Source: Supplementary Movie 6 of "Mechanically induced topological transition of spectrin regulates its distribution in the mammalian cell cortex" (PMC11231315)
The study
The authors ask how the spectrin meshwork under the plasma membrane of mouse embryonic fibroblasts is organised, and how it relates to actin stress fibres and myosin-II, using fixed and live microscopy, drugs and modelling.

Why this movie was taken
To view spectrin and myosin together in a living cell. The fibroblast sits on fibronectin lines (4 µm wide, 12 µm non-adhesive gaps; not stained), used to create different cortical zones. It is filmed by TIRF, which shows only the part close to the glass. Green: GFP-βII-spectrin. Magenta: tagged myosin light chain (MLC), marking non-muscle myosin-II; called RFP-MLC in the panel, mCherry-MLC in the text. The opening card says RFP-Actin, apparently an error. Panels: merge; MLC alone, inverted (dark = signal); automated MLC puncta tracking (coloured circles). Below are zooms of three boxes, labelled as medium (1), low (2) and high (3) spectrin density. Methods give 10 s between frames; clock in seconds, 1680 s at the end. Scale bar 20 µm.

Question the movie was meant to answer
How do MLC puncta behave over time in zones of different spectrin density?

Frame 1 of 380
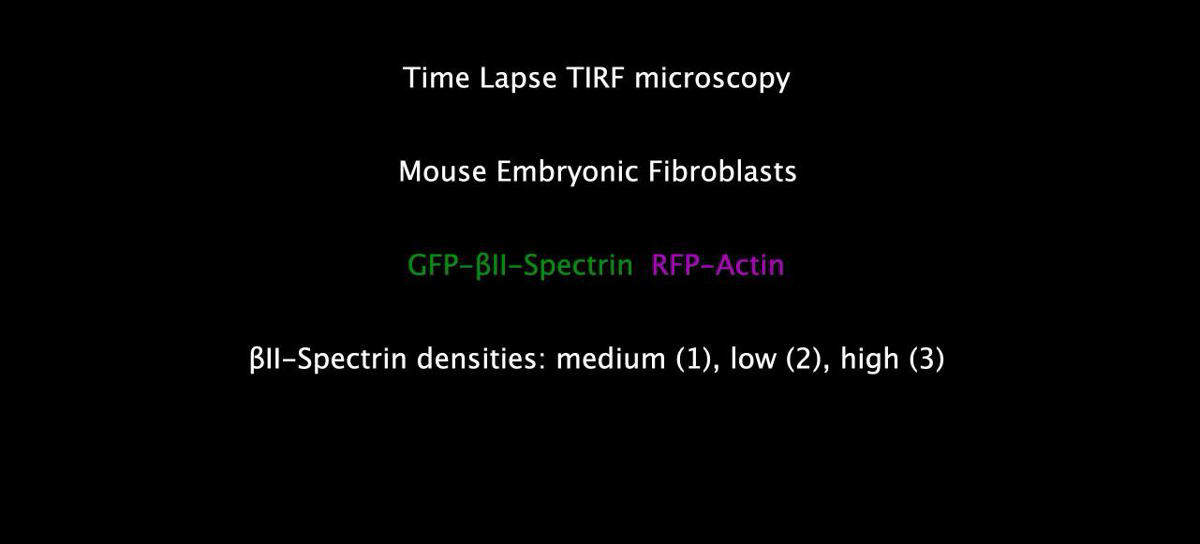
The system is the ventral cortex of a mouse embryonic fibroblast, where two networks share the space under the plasma membrane. βII-spectrin pairs with αII-spectrin into long, flexible tetramers that crosslink short actin filaments and bind the membrane, forming an elastic meshwork. Non-muscle myosin-II assembles into bipolar filaments about 300 nm long, which pull antiparallel actin filaments together. Each MLC punctum is probably one such filament or a small cluster, and in other fibroblasts these align into stacks along stress fibres anchored at adhesions. Here the cell can adhere only along fibronectin lines, so its cortex should divide into adhered zones above the lines and unsupported zones bridging the gaps.

The experiment asks whether myosin puncta appear, move and persist differently where spectrin is sparse, intermediate or dense. Spectrin could exclude myosin, confine it, or simply occupy cortex that lacks suitable actin; co-imaging alone can show the association but not the cause. Because TIRF sees only about the first 100–200 nm, a punctum may also vanish by leaving the glass rather than disassembling.

The cell's state cannot yet be judged: this frame is only a title card, naming the three spectrin densities and labelling as actin what should be read as MLC.

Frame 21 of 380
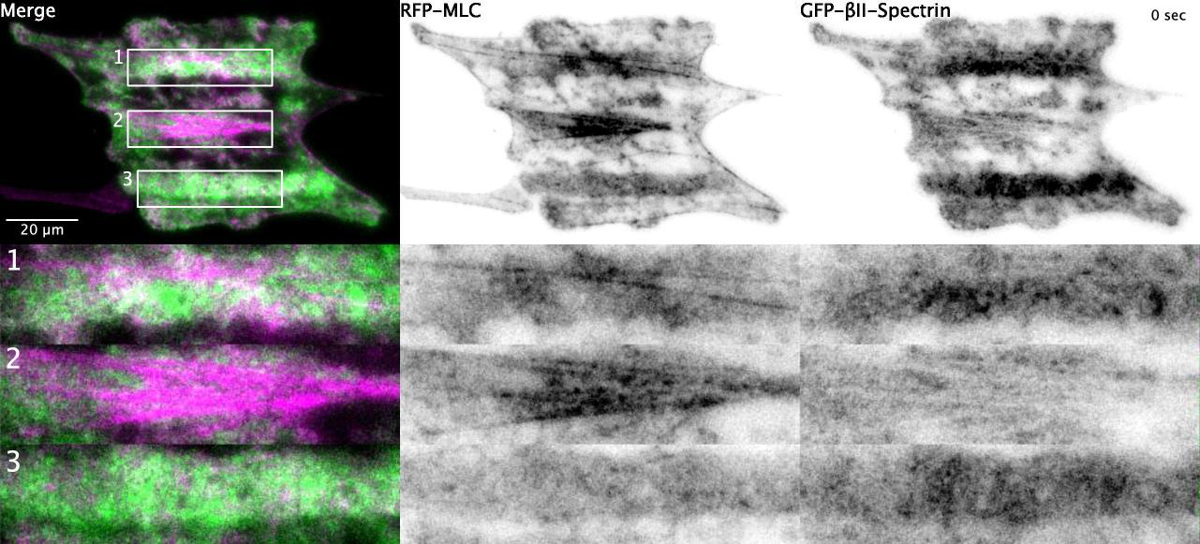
The fibroblast enters the movie with its ventral cortex already divided, myosin-rich in some zones and spectrin-rich in others. In the low-spectrin zone, MLC is dense and drawn into parallel, punctate fibres that converge toward one end, probably a contractile stress-fibre array; the faint βII-spectrin there, a little over half as bright as in the dense band, runs in streaks along the same axis. In the high-spectrin zone, spectrin forms a dense band while MLC is weak and diffuse, without clear fibres. The medium zone holds both: spectrin patches sit beside MLC-rich ones, partly overlapping, and thin MLC fibres cross it. The two networks are therefore biased apart but not mutually exclusive.

The three zones repeat about every 17 µm, close to the 16 µm spacing of the fibronectin lines, and fall between the cell's pointed extensions, so all probably bridge gaps. TIRF can still image such freestanding cortex, where earlier work in these cells also found spectrin and actin complementary (PMC7547731). Both signals are dim between the zones, so height above the glass shapes the picture too, but it cannot explain why their ratio reverses from one gap to the next. This is 0 s, so puncta dynamics remain unknown.

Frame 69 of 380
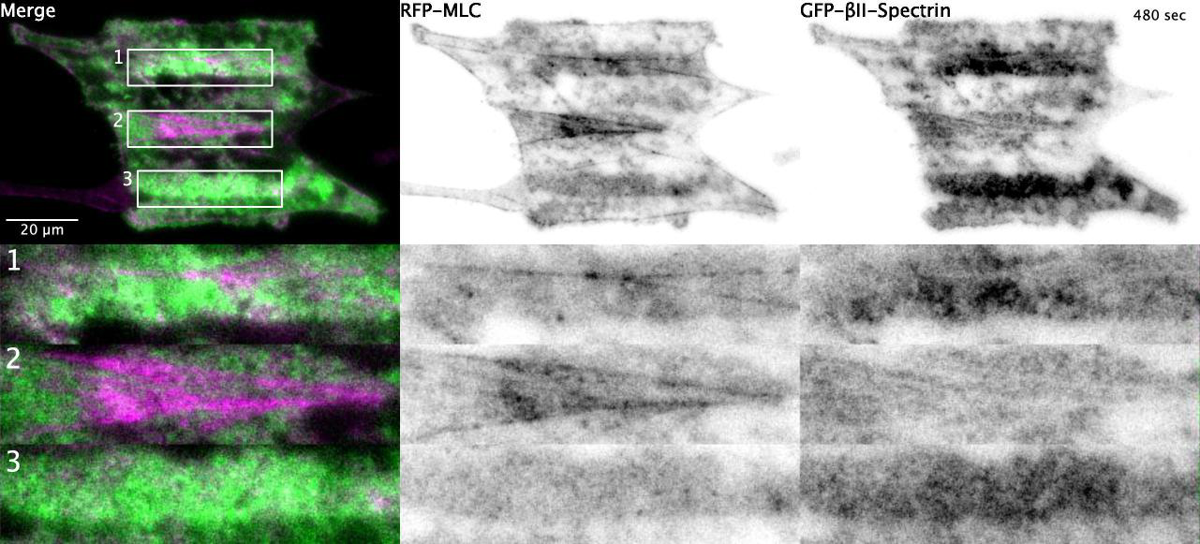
Over these eight minutes the low-spectrin zone changes shape most: its dense MLC array thins into two main bundles converging on the same end, with weaker MLC between them. Most of the loss comes in the first four minutes. MLC falls by about 30% in this zone but also by about 22% across the cell, so much of the dimming is shared and probably photobleaching. The core of the array loses more, about 37%, so myosin filaments there are probably also disassembling, leaving the TIRF layer or merging into the surviving bundles. The βII-spectrin streaks lose contrast from about 320 s although total spectrin in the zone does not fall, so the meshwork becomes more even rather than being lost. At the zone's wide end, where myosin is sparse, spectrin rises slightly while MLC drops.

In the medium zone, a thin MLC fibre persists along the flank of the spectrin patch, whereas MLC clusters beside the patch come and go, one showing near 400 s and largely gone by 480 s. That suggests brief local myosin assembly outside stable fibres. The high-spectrin band keeps its dense meshwork and weak, diffuse MLC throughout, so the zones' bias holds while myosin reorganises.

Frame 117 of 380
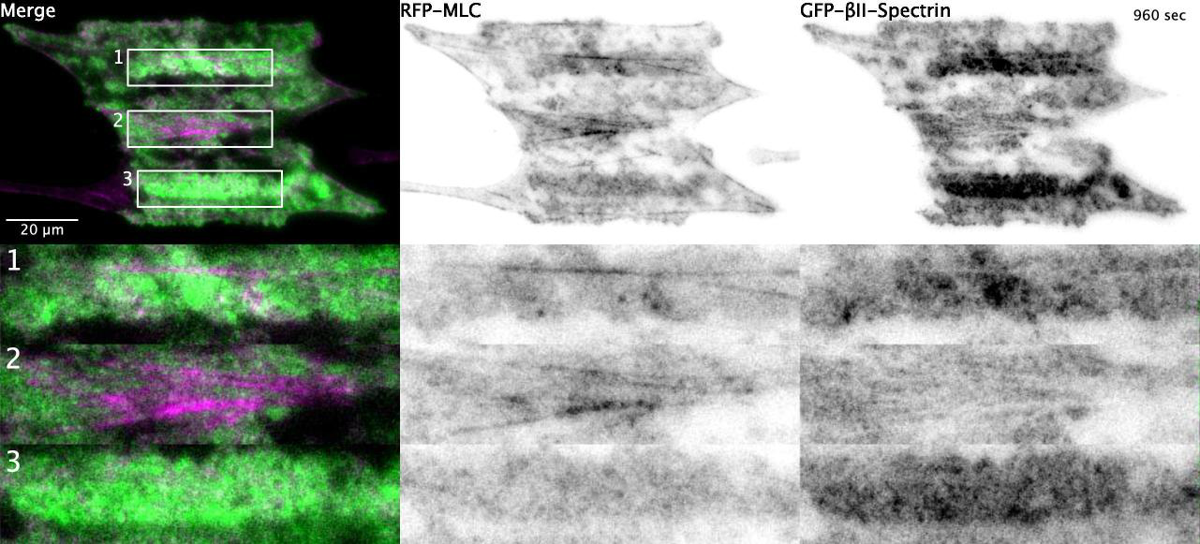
Myosin follows two different time courses here. In the low-spectrin zone it stays in fibres but is redistributed along them. The bundle on one flank now has a short, dense, punctate stretch, while MLC thins near the convergence point. Myosin is probably concentrating where antiparallel actin still overlaps, by local assembly or by sliding, though single puncta cannot be followed at this spacing. The fine βII-spectrin streaks regain contrast and run between the MLC fibres rather than on them: within the array, spectrin is locally low where MLC is high. In other fibroblasts the meshwork likewise fills the spaces between long actin cables (PMC7547731).

In the medium zone, the flanking fibre persists, but compact MLC clusters come and go. A strong group at 800 s returns to the same site as the one near 400 s, is split into smaller spots by 880 s, and is weaker by 960 s. These clusters partly overlap spectrin, so spectrin does not strictly exclude myosin. They look like short contractile pulses, but no local contraction is evident.

The high-spectrin band remains dense and fibre-free; a few faint puncta near one end at 800 s do not last.

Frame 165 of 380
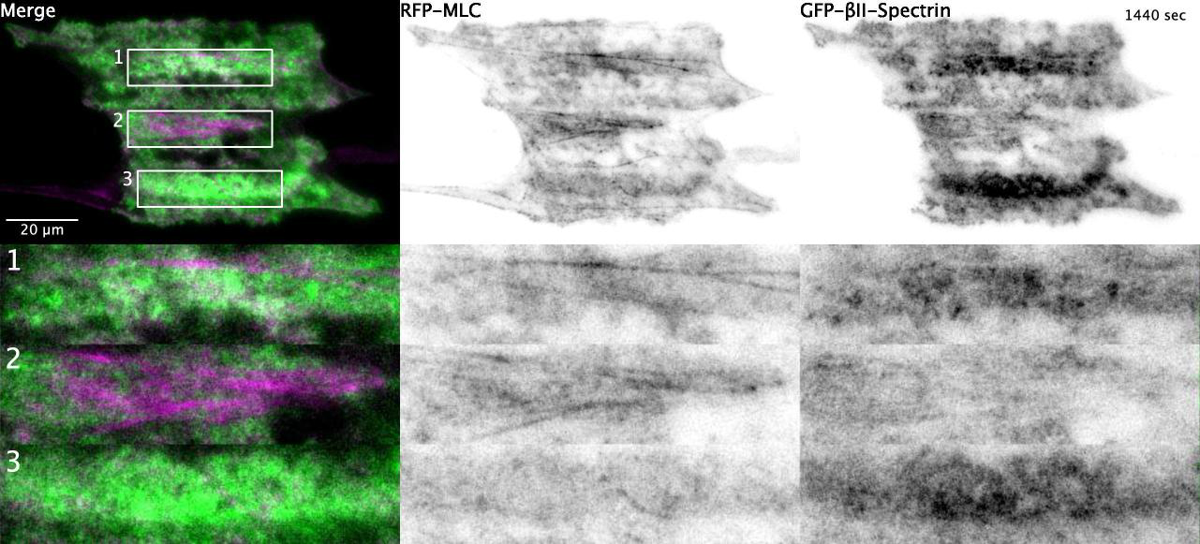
Myosin in the medium zone makes its clearest pulse so far, and it spreads rather than moves. From about 1000 s MLC rises beside the dense spectrin patch and extends into the adjoining spectrin-poor strip, where it more than doubles by 1210–1270 s while the original site stays strong. Most is gone by 1400 s, leaving an oblique MLC streak; the flanking fibre persists throughout. Spectrin in that strip also rises, by about half, but peaks near 1120–1180 s and falls back while MLC is still climbing. Cortex approaching the glass may lift both signals, yet their different timing points to a real change in myosin. The compact spectrin patch loosens, its mean signal down about a fifth by 1360 s, so the meshwork also rearranges, though this does not show that myosin pulled it.

In the low-spectrin array, the dense punctate stretch loosens and MLC recovers toward the convergence point, so the earlier concentration was temporary redistribution within a lasting fibre array.

The high-spectrin band keeps its overall density, although its densest clumps thin at one end. A curved string of MLC spots is visible inside it by 1360 s and remains at 1440 s, so dense meshwork can hold a short myosin alignment for a minute or more.

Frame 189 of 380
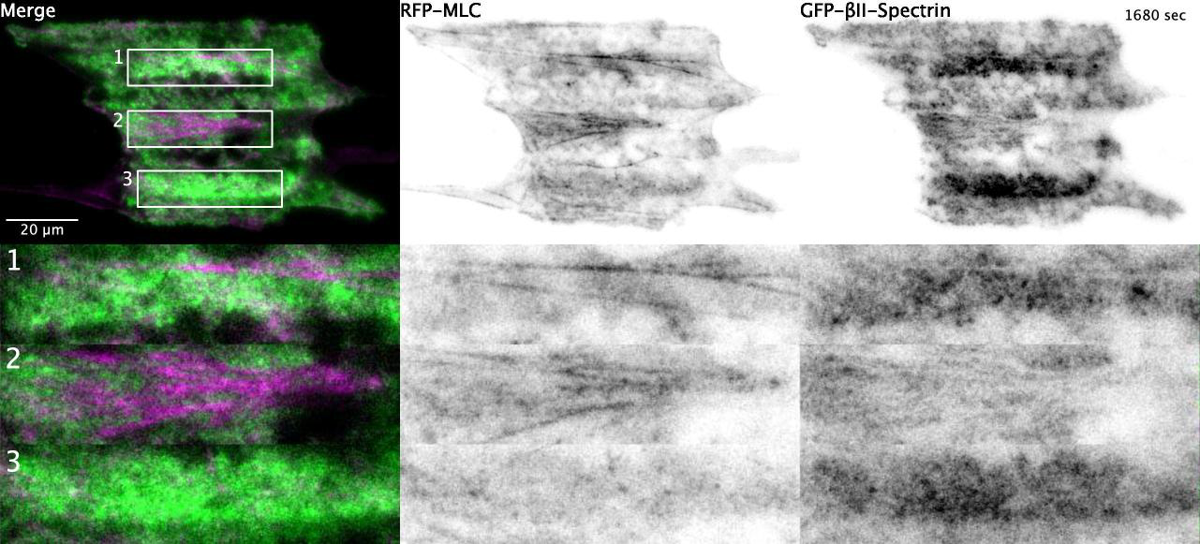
At the end of the recording the low-spectrin zone still holds its contractile array, but the myosin is spread over more fibres. Between the two main bundles, several thinner punctate MLC fibres become distinct by 1680 s, so part of the earlier thinning was reversible, as expected if filaments keep assembling on lasting actin tracks. Along that array's flank, a βII-spectrin patch sharpens from about 1520 s, just outside the MLC bundle, probably through local meshwork condensation or recruitment.

In the medium zone the flanking fibre persists and a short, fainter MLC line appears beside it from about 1480 s. MLC builds again in the spectrin-poor strip from about 1560 s, now drawn out along the oblique streak left by the last pulse. In other cells, myosin pulses can organise ventral cortex into new stress fibres (PMC7877910); this streak could be an early case, but actin is not shown.

In the high-spectrin band the curved MLC string breaks up by about 1500 s, leaving scattered puncta. Beyond the boxed zone, where the band meets a pointed extension, spectrin and MLC both fall by more than half by 1520 s and the cell's free edge there fades. Their joint loss fits retraction or lifting from the glass better than exchange of one network for the other.

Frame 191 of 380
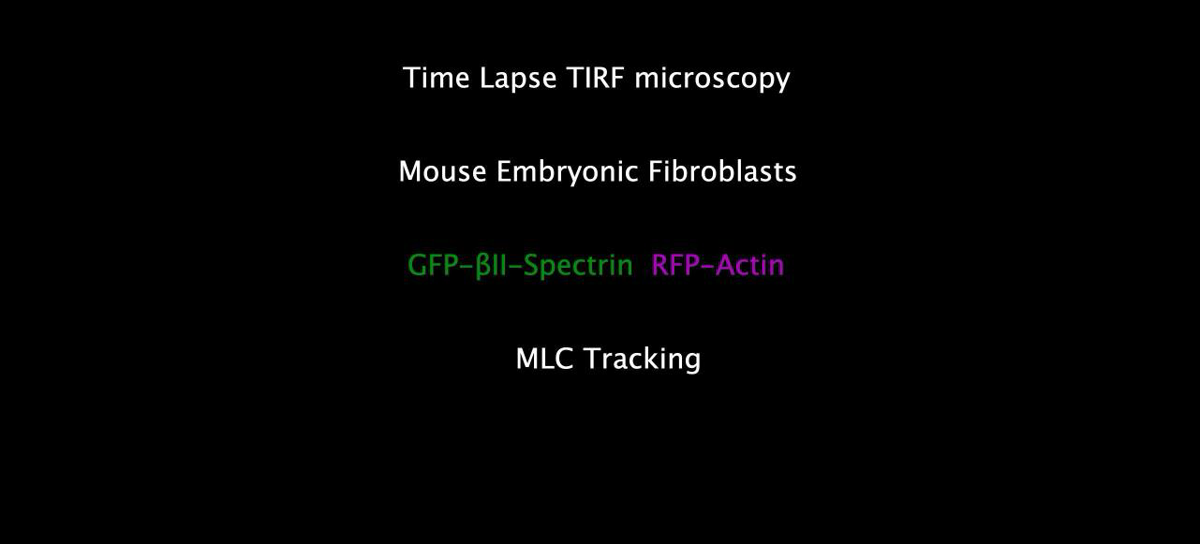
The cell shows nothing new here: the recording ended at 1680 s, and this card introduces MLC tracking, probably of the same cell over the same period. Its "RFP-Actin" label should again be read as MLC.

Tracking can address what the images left open: whether myosin assemblies differ in lifetime and movement between zones, or only in number. If lasting actin bundles hold myosin, puncta in the low-spectrin array should persist and move mainly along the fibres. If dense spectrin, or the actin beneath it, supports only brief assembly, tracks there should be few and short; if spectrin instead confines myosin, puncta could persist but move little. The medium zone may mix stable fibre puncta with pulsing clusters.

Two cautions apply to the biology: closely packed filaments in the array can be merged or swapped between frames 10 s apart, and weak diffuse MLC in the dense band can yield short, false tracks.

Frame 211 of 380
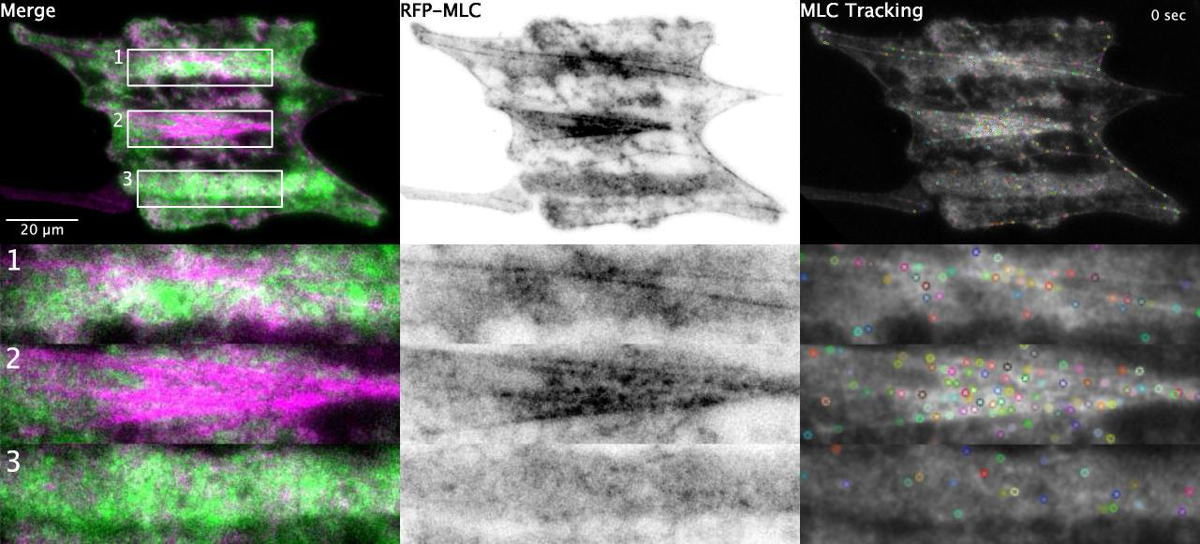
The replay returns the cell to 0 s, now with individual myosin assemblies marked, and their density already differs between zones. In the low-spectrin array, MLC puncta crowd the middle of the converging fibres, with fewer toward the ends, as expected if many bipolar filaments load onto shared actin bundles. In the medium zone, many puncta line up along the thin flanking fibres, while others scatter around the spectrin patches. The high-spectrin band has the fewest, spread without alignment, so the weak MLC there includes at least some discrete spots, though a few may be noise in the diffuse signal.

Puncta also line the cell's concave free edge between extensions, where MLC forms a thin rim with little βII-spectrin. This is probably a contractile actin arc under tension, as in other cells bridging non-adhesive gaps, and it extends the networks' bias beyond the three zones.

These are starting positions only; lifetime and movement remain untested.

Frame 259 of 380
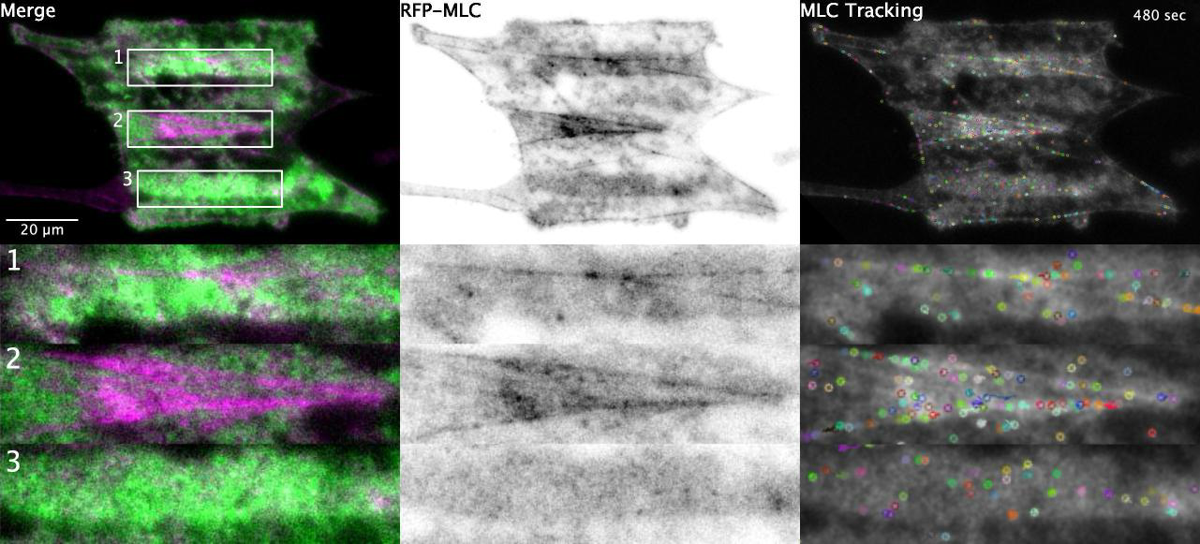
Tracking suggests the zones differ in how myosin is organised and how long it stays, more than in whether puncta form at all. In the low-spectrin array, MLC puncta stay crowded over these eight minutes, at about 60 in the zone. As the array thins, many line up along the remaining bundles, especially the lower one, leaving short track segments roughly along the fibre. About one track in ten there lasts two minutes or more, which fits myosin filaments held on, or repeatedly loaded onto, lasting actin bundles.

In the medium zone, puncta keep lining the flanking fibre, while the MLC cluster beside the spectrin patch near 400 s is mostly gone by 480 s, so fibre myosin outlasts clustered myosin.

The high-spectrin band carries about 35 scattered, unaligned puncta, somewhat more than at 0 s but still the fewest per area. Only about one track in fifty there lasts two minutes. Dense spectrin cortex thus permits small myosin assemblies but seems to lack aligned actin to order or hold them, though weak signal also breaks tracks and some marks may be noise. No zone shows long-range transport; long-lived puncta mostly move less than 2 µm.

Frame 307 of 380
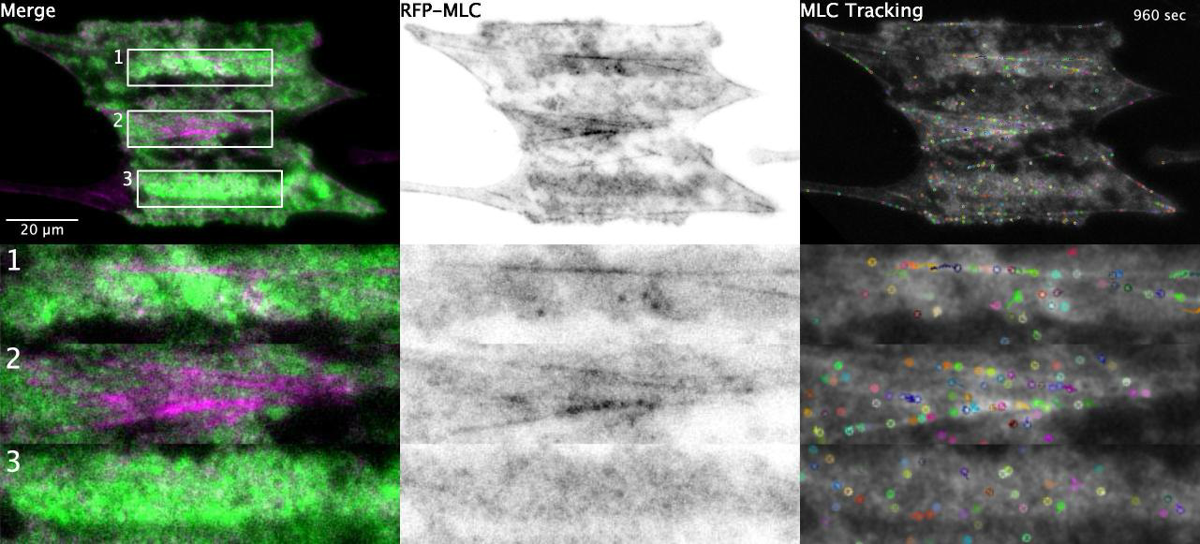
Some myosin assemblies stay on a stress fibre for minutes. On the medium zone's flanking fibre, one track keeps its identity from 480 to about 810 s, drawn out only about 2 µm along the fibre, and several others last 2.5 to 3 minutes or more, with hardly any sideways movement. Lasting actin bundles probably retain myosin while it slides or exchanges subunits.

Off the fibre, the cluster that breaks up between 800 and 880 s contains two tracks that hold almost still for about two minutes and end as it disperses, so assemblies were probably lost in place, by disassembly or by leaving the TIRF layer. A separate track, which arises about 4 µm away beside the spectrin patch near 770 s, crosses the fibre direction by about 2 µm between 820 and 890 s and then stays put to 960 s. Cortical myosin can therefore move locally, but this one did not come from the cluster.

In the low-spectrin array, puncta remain dense and aligned, with about 7% of tracks lasting two minutes, though crowding makes identities unsure. In the high-spectrin band, the brief 800 s puncta register as a local crowd that thins within about 40 s. Only one or two tracks in a hundred there last two minutes, the longest surviving from 800 s to the end of this interval.

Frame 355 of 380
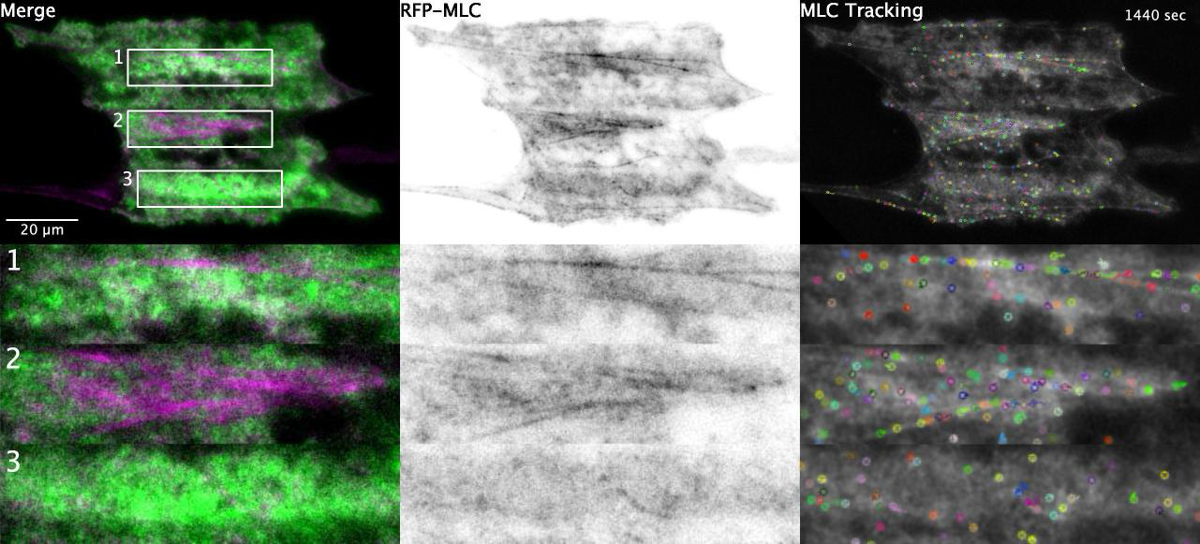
Tracking shows the medium zone's strong pulse to be a crowd of myosin assemblies that spreads by addition. From about 1000 s puncta gather beside the spectrin patch; from about 1200 s further ones appear where the cluster enters the spectrin-poor strip. Many last only seconds to a minute, but several hold nearly still for two to four minutes, and no visible track spans the distance from patch to strip. By about 1400 s nearly all are gone. New filaments probably formed successively along the way, although lost identities could hide short-range flow. The flanking fibre meanwhile keeps its rows of puncta along both diverging branches.

In the low-spectrin array, one punctum settles at the convergence point from about 1130 s and is still there at 1440 s, drifting only slightly along the fibre, as MLC recovers there.

The high-spectrin band rises from about 36 to 48 puncta by 1280–1360 s. A few lie near the brief curved MLC string, supporting real, transient myosin assembly, though faint detections remain uncertain. Several tracks in this band now last four minutes or more without following a common direction, so dense spectrin cortex seems to lack lasting alignment more than myosin itself.

